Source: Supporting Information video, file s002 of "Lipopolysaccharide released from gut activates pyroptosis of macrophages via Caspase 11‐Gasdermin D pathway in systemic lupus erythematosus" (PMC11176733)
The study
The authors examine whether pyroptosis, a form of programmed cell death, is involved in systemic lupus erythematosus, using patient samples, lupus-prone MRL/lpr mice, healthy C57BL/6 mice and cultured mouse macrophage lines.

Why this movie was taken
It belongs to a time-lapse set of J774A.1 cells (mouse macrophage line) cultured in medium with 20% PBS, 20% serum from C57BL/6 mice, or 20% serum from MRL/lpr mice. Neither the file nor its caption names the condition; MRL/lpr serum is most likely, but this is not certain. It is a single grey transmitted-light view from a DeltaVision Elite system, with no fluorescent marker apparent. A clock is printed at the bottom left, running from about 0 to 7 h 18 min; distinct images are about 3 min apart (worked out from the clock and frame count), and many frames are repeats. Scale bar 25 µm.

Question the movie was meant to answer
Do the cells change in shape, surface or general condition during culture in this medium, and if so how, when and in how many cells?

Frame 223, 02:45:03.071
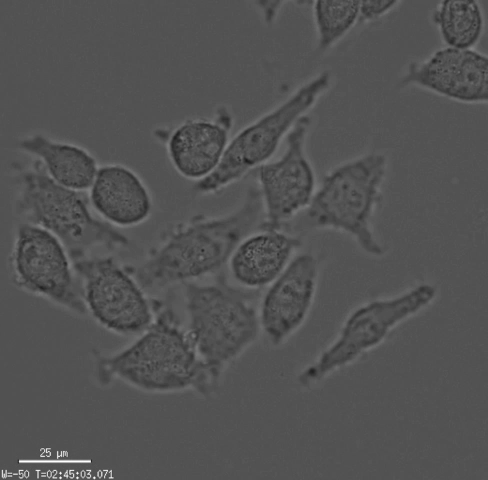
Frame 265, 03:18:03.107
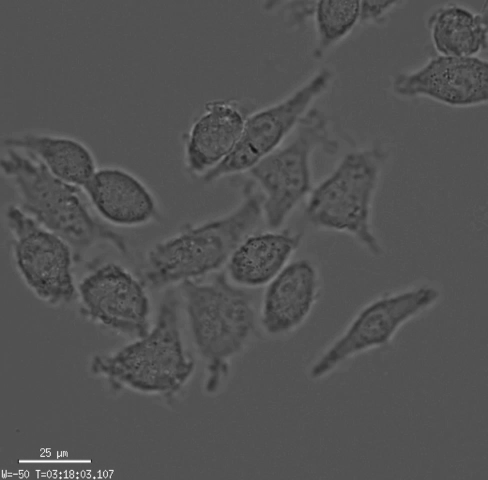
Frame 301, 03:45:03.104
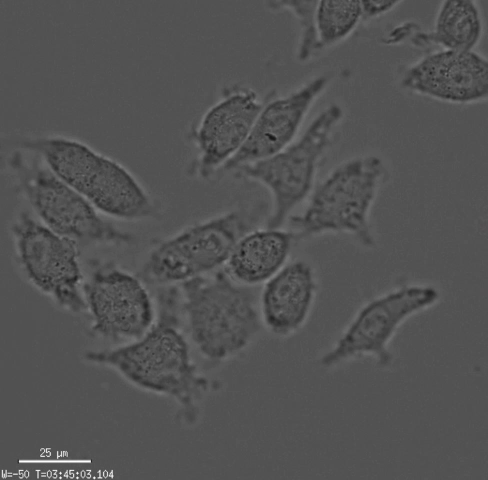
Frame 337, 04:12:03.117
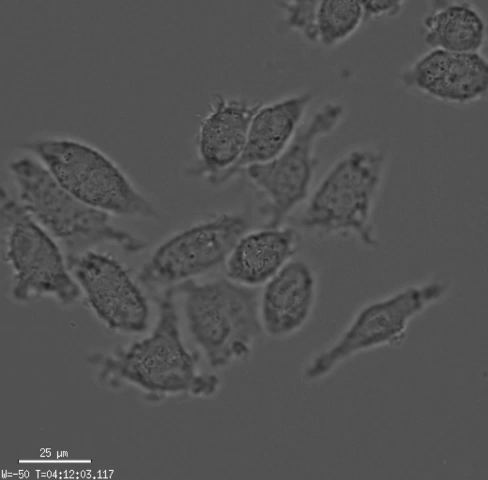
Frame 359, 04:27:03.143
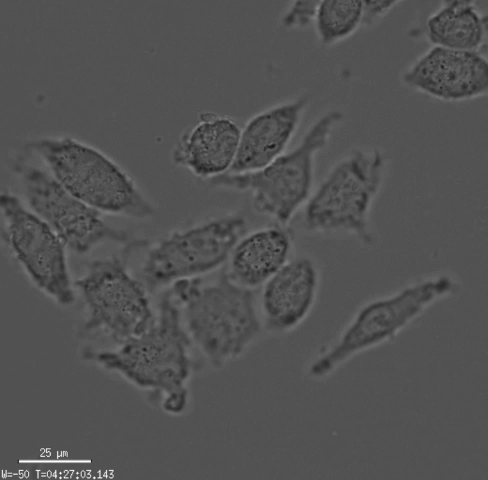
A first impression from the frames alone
Two apparent daughters rejoin into one cell well over an hour after cleavage. Seen: two dense, sharply bounded bodies touch at a narrow neck until about 3 h 18 min. By 3 h 30 min they share a broad waist, by 3 h 45 min one outline encloses them, and no waist returns. The rejoining starts after the smaller product has extended a process and the larger has become pointed. Inference: late regression through an open cytoplasmic bridge is likely, perhaps helped when the two bodies re-adhered and flattened. True fusion of separated cells also deserves testing, because macrophages are a lineage able to form multinucleate cells by fusion.

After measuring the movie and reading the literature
A macrophage's failed division ends as one cell
In one mouse macrophage out of one dividing cell seen, a rounded cell pinches into what look like three lobes, two lobes merge again within about half an hour, and about an hour and a half after pinching began the remaining two bodies also merge into one outline that lasts to the end of the movie.

What cannot be tested comes first. This is one event, the only clear division in three movies, in unlabelled transmitted light. Mitosis, bridge and nuclei are inferred, and no rate or cause can be given.

The observation itself is real. A large macrophage, round from the start, blebs and furrows at about 1:45. It appears to cleave into three lobes, not two. The line between the right-hand lobes is strong to 1:54, weak to 2:12 and gone at 2:15, leaving one large and one small body. Division was thus already failing before the reported event.

The remaining neck narrows to 20 px (7 µm including halos) at 3:06-3:09, then widens to 42.5 px by 3:45 and 48 px by 4:03. The junction reads 95-101 at 3:00-3:12, 87 at 3:18, and thereafter stays within the range found inside the finished cell (86-91). A tracked pair that remains two cells exceeds that range in 30 of 30 images. Projected area is conserved across the rejoining, 500 against 484-490 µm², which argues against overlap, although it falls to 395 µm² by the end. The cell stays single to 7:18.

The best explanation is failed cytokinesis with the furrows regressing in turn through a bridge that stayed open. The evidence on the bridge is mixed. At its weakest point the junction reads like cell interior in nearly all images to 2:57, which suits an opening, yet just before rejoining even the weakest point is brighter than interior, which suits a sealed contact. The weakest-point measure also fails in a few control images. True fusion is therefore less likely but not excluded.

The other movies show no clear division, so repetition is not testable. They suggest the condition: s001 matches the healthy-serum panel of Figure 2C and s003 looks like lupus serum, so this is probably the PBS control, by elimination. Nothing ties the event to lupus serum or pyroptosis. The paper does not mention it.

The literature makes it ordinary. Nearest is a 2012 report of J774.1 sisters fusing back 44.6 min on average after cytokinesis starts when carrying Candida, with 0.9% failure without it. The order three lobes to two to one, the last after an hour and a half, is described in asbestos-treated RPE-1 cells. Only the combination is left: a three-lobed start and a 90-min delay in one macrophage without visible cargo. Low interest unless it recurs.

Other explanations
(a) True fusion of sealed sisters. For: junction brightest, even at its weakest point, at 3:00-3:12 just before opening; macrophage lineage. Against: bodies never separate, opening at the persisting neck, about 90 min after furrowing. 0.12. 
(b) Overlap or tight adhesion without continuity. For: single-plane transmitted light; line of granules to frame 313; null readings also occur while two bodies are visible. Against: no waist, area 500 to 484-490 µm², junction at null in every image 265-361 while the control pair never is, one outline for the remaining 3.5 h. 0.04. 
(c) Not mitosis but blebbing or stress in a cell that rounds and re-spreads. For: vigorous blebbing 1:45-1:57, round for at least 1 h 42 min, no DNA marker. Against: sharp furrows, smooth lobes, re-spreading. 0.04. 
(d) Video artefact: repeat frames mapped, smooth change over a dozen images, under 0.01. 
(e) Lupus serum as the cause: untested and unlikely. s001 matches the C57BL/6 panel of Figure 2C and s003 has the ring-nucleus ballooning of the MRL/lpr panel, so s002 is probably PBS, by elimination only: no field of s002 was matched to the PBS panel.

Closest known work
NEAREST: PMC3430961 (opened), J774.1 macrophages on a DeltaVision. Same: sisters stay together and fuse back into one large cell, on average 44.6 min after cytokinesis starts with C. albicans; 0.9% of mitoses fail without it. Differs: fungal hyphae spanned both daughters in the failed cases; no three-way cleavage described; about half the delay. 
PMC4891019 (opened): Fig. 3E legend, RPE-1 multipolar telophase gives 3 cells, two fuse, and after 1 h 30 min cytokinesis fails, leaving one multinucleated cell. Same sequence and timing; differs: asbestos fibre, not macrophage. 
PMC2535564 (opened): J774.16 daughters occasionally fuse when carrying yeast; not seen in uninfected or bead-loaded cells. 
PMC5127043 (opened): RAW264.7 failed cytokinesis on video; 0.83% binucleate in controls. 
PMC4751386 (opened): incomplete cytokinesis in osteoclast precursors. PMC11090133 (opened): late furrow regression in hepatocytes. PMC6721694 (opened): multipolar division, cytokinesis failure and fusion in heated cancer cells.
LEFT AS NEW: only the combination, one J774A.1 cell with no visible cargo, three lobes, and a delay of about 90 min.

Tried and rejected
Threshold segmentation was patchy; replaced by halo tracing and radial outlines. A lowest-barrier measure at heavy smoothing did not separate joined from divided states and its control points were misplaced; discarded. The first transverse-line measure had a drifting control line and a first-furrow line that did not cross the furrow; both redone in a check with tracked control centres and a line through the furrow. Weakest-point readings are reported but not decisive, as some control images fall to null. Nuclei in the final cell could not be counted. Mechanism tests (label, DNA, z-stack) cannot be run.

